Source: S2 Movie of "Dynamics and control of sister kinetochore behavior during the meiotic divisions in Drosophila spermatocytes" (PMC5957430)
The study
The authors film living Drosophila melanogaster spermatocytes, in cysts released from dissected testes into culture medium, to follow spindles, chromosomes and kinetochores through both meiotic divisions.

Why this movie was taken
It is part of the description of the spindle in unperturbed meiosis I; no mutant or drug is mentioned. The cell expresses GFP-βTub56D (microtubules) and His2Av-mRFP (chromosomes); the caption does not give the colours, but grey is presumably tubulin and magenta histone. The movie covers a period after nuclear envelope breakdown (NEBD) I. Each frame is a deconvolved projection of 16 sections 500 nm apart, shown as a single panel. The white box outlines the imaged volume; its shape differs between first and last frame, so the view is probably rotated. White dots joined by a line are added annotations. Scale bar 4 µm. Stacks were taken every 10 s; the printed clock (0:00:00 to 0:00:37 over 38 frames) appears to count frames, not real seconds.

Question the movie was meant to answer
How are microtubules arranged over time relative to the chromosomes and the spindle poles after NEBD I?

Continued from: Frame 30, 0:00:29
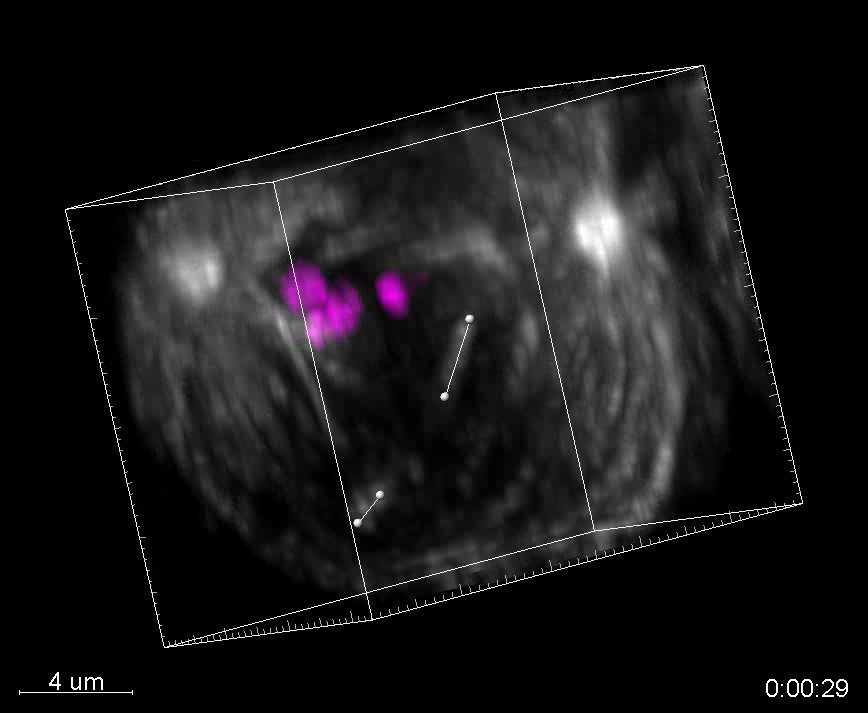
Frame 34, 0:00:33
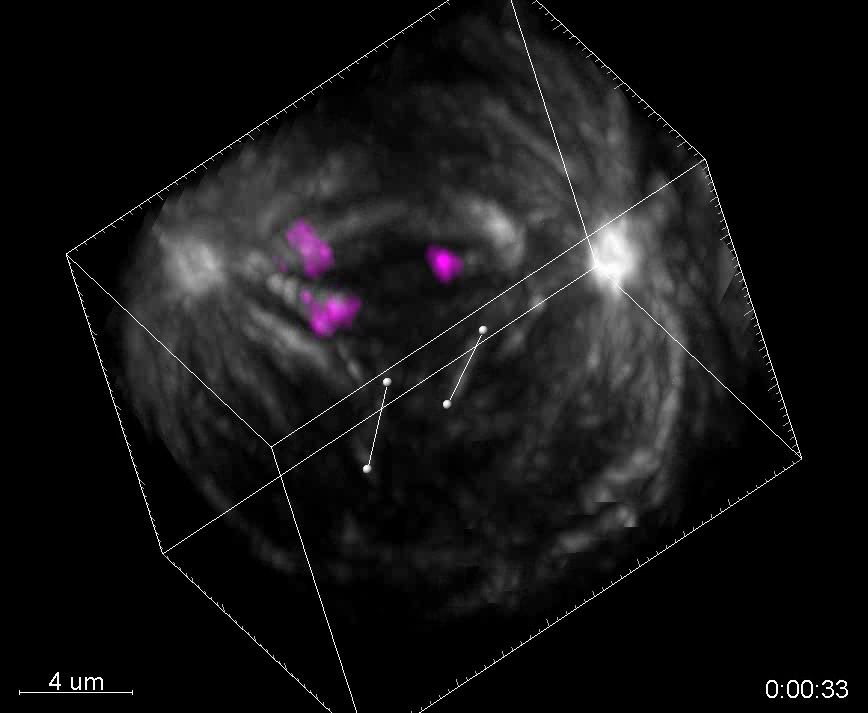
The spermatocyte now moves one bivalent toward the farther pole. Step by step, the middle bivalent goes from about 6.7 to 8.5 µm from the nearer pole, passing the spindle midpoint in probably 40 s, while the poles stay roughly 14.5 µm apart and its neighbours remain near 3.8 and 4.5 µm. The turning view cannot produce this steady, selective shift, because it turns around nearly the pole axis, so a real pull or push is likely. Yet the farther pole's hooked tubulin bundle still ends about 1.5 µm ahead of it, with only faint signal between, so the attachment remains a guess.

On the other side, a beaded bundle from the nearer centrosome reaches the poleward face of the lower bivalent, the best kinetochore fibre candidate so far; a second bundle runs past it. The turn has exchanged the two poleward bivalents in view, so this is the one that earlier lay uppermost and already had beaded tubulin leading to it.

The second annotation still follows a streak about 3 µm long with no visible link to either centrosome, and the first again marks about 3 µm, though the streak under it is faint.

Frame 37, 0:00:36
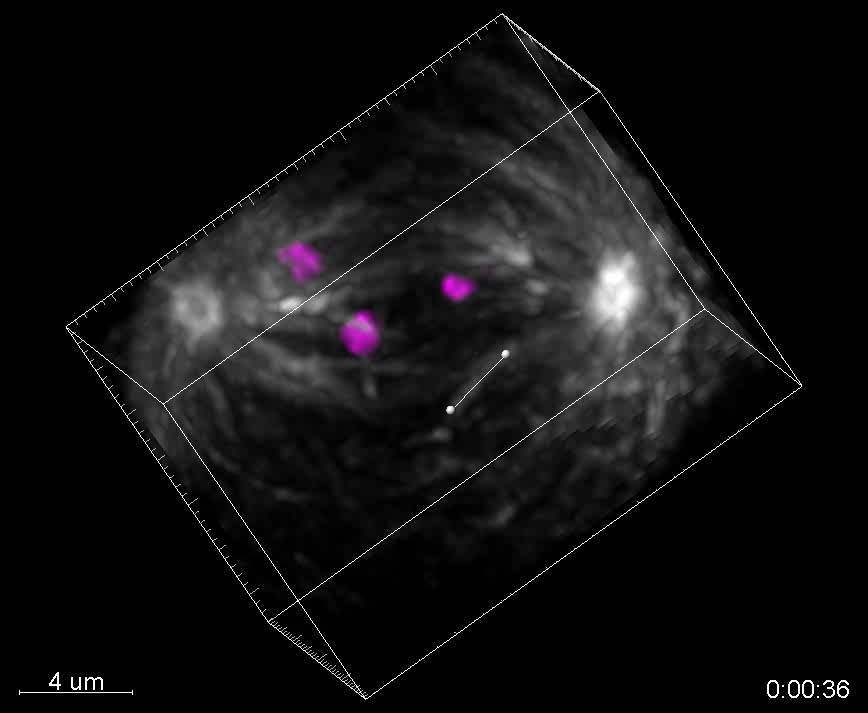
The middle bivalent keeps its place in the farther half of the spindle, about 8.9 µm from the nearer pole, while the poles stay about 14.7 µm apart. Holding there supports real, selective displacement, probably driven by stronger coupling to the farther pole. The farther pole's hooked bundle now appears as a fan of strands meeting at a bright spot about 2.5 µm from this bivalent. A second spot lies nearly on the line to the pole, yet neither continues visibly onto chromatin.

The lower bivalent jumps from about 4.4 to 5.5 µm in the last step, probably 10 s, too brief to call congression. My kinetochore-fibre candidate holds up: just before this step, the bivalent drew out a pointed His2Av lobe toward the nearer pole beside the beaded bundle, as chromatin pulled at its centromere would. The bundle now also runs along the gap between the lower and upper bivalents, but fainter tubulin continues from it onto the lower one. Contact at several angles makes chance overlap less likely, though kinetochores are unlabelled.

The first annotation is gone, and little signal persists there, so that bundle could have disassembled. The second streak remains near 3 µm, joined to neither centrosome.

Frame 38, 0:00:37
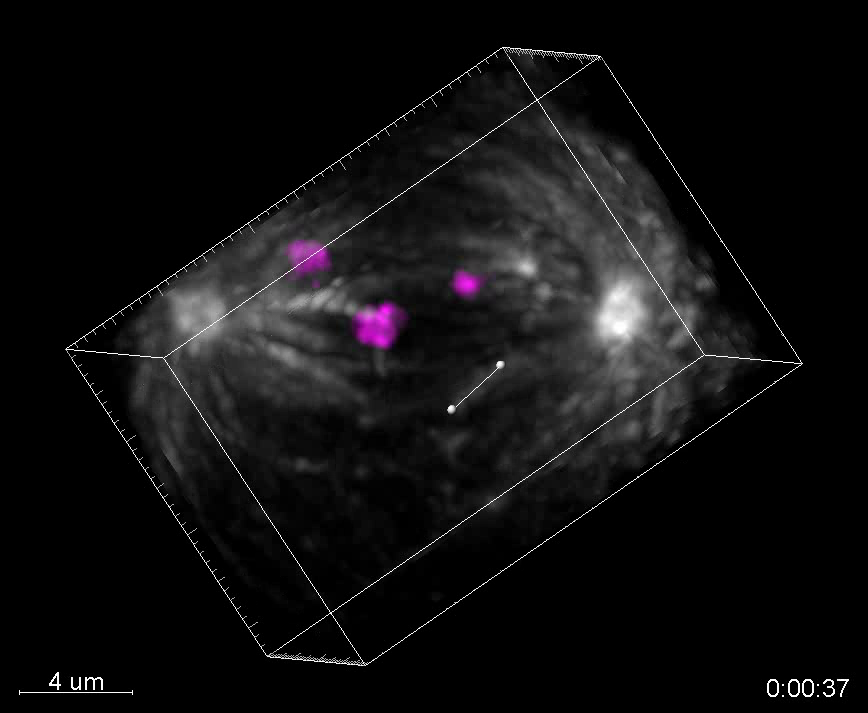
The spermatocyte ends the movie still in prometaphase, with no metaphase plate. In this last step, probably 10 s, the lower bivalent goes from about 5.5 to 6 µm from the nearer pole, its second shift in that direction. The other two gain only about 0.2 to 0.3 µm, so at least part of this is its own movement toward the middle.

The nearer pole's beaded bundle again meets the poleward side of the lower bivalent and is now longer, so the candidate kinetochore fibre has kept contact while the bivalent moved away from that pole. This is the best-supported attachment in the movie, though not proven without a kinetochore marker. The middle bivalent stays in the farther half, but the tubulin spots ahead of it still fall short of chromatin. A short tubulin stub beside the lower bivalent persists without a visible link to either pole.

Overall, the shell is turning into a spindle. Compared with the same viewing angle one full turn earlier, tubulin signal is about 1.5 to 2 times higher at mid-spindle and more than doubled in the nearer half, while it falls outside the nearer pole and at the sides. The three bivalents have also drawn in from about 3 to 5 µm to about 2 µm from the pole axis. The marked streak shortens in view through rotation, still unconnected to either centrosome, which is compatible with non-centrosomal origin but doesn't prove it.

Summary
The spermatocyte spends the movie in prometaphase I, about 6 min if each clock count is one 10 s stack. Its two centrosomes stay about 14 to 15 µm apart throughout, so bipolarity precedes chromosome alignment. At 0:00:00 their asters arc around a tubulin-poor space, probably the former nucleus. Persisting membranes, known in these cells (PMC4042853) but unlabelled here, may limit entry. The three chromatin masses, probably the large bivalents, all lie about 5 µm from one pole.

The view makes one full turn in about 34 frames around an axis nearly parallel to the pole axis, so positions along the spindle can be compared throughout. All three bivalents drift to 5.5 to 6 µm by 0:00:13. Two then move poleward, to about 3 to 3.6 µm at 0:00:18. The third jumps toward the middle at 0:00:20, slips back by 0:00:26, and passes the midpoint by 0:00:33. At 0:00:37 they lie roughly 3.6, 6 and 9.2 µm from the nearer pole, with no metaphase plate. They also draw in from about 3 to 5 µm to about 2 µm from the pole axis. Unequal, changing attachments could explain the uncoordinated axial movement.

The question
The movie answers this partly. At first most microtubules radiate from two opposed centrosomes and form a peripheral shell around the chromosomes (0:00:00, 0:00:13). The interior then fills, first on the nearer side (from about 0:00:18) and later at mid-spindle (clearly by 0:00:29). Between matching views one full turn apart, tubulin signal rises about 1.5 to 2 times at mid-spindle and more than doubles in the nearer half, while it falls outside the nearer pole. Bundles from both poles reach inward near the bivalents. The clearest runs from the nearer pole to one bivalent and keeps contact from 0:00:33 to 0:00:37. Two marked streaks show no visible link to either pole: one lies about 9 µm to the side of the pole axis, the other about 4 µm.

The movie does not establish which bundles are kinetochore fibres, because kinetochores are unlabelled. Nor does it cover alignment or a compact metaphase spindle. Changing angles make the growth of most single bundles hard to measure, though the second marked streak probably lengthened, from about 0.5 to about 3 µm between 0:00:19 and 0:00:29.

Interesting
1. The marked tubulin streaks, about 3 µm long, lack visible links to the centrosomes. They could be non-centrosomal microtubules, perhaps nucleated on envelope remnants, as seen when centrosomes are kept at the cell surface (PMC317275), or near kinetochores and chromatin (PMC4042853). Confidence is moderate that they are separate, low on origin. EB1 comet tracking, with γ-tubulin and envelope markers, or filming acentrosomal spermatocytes, would test this.

2. One bivalent crosses to the farther half of the spindle while another stays near the closer pole, and steps of 1 µm or more occur within probably 10 s. Each bivalent may gain and lose attachments independently. Confidence is high for the movements, low for the cause. Labelled kinetochores, plus laser cutting of candidate fibres, would test it.

3. All three bivalents begin nearer one pole, before robust fibres are visible. This could reflect inherited nuclear position or early one-sided capture. Confidence is high for the offset, low for its explanation. Filming from before NEBD, and comparing cells with microtubules depolymerised just before NEBD, would help separate these.

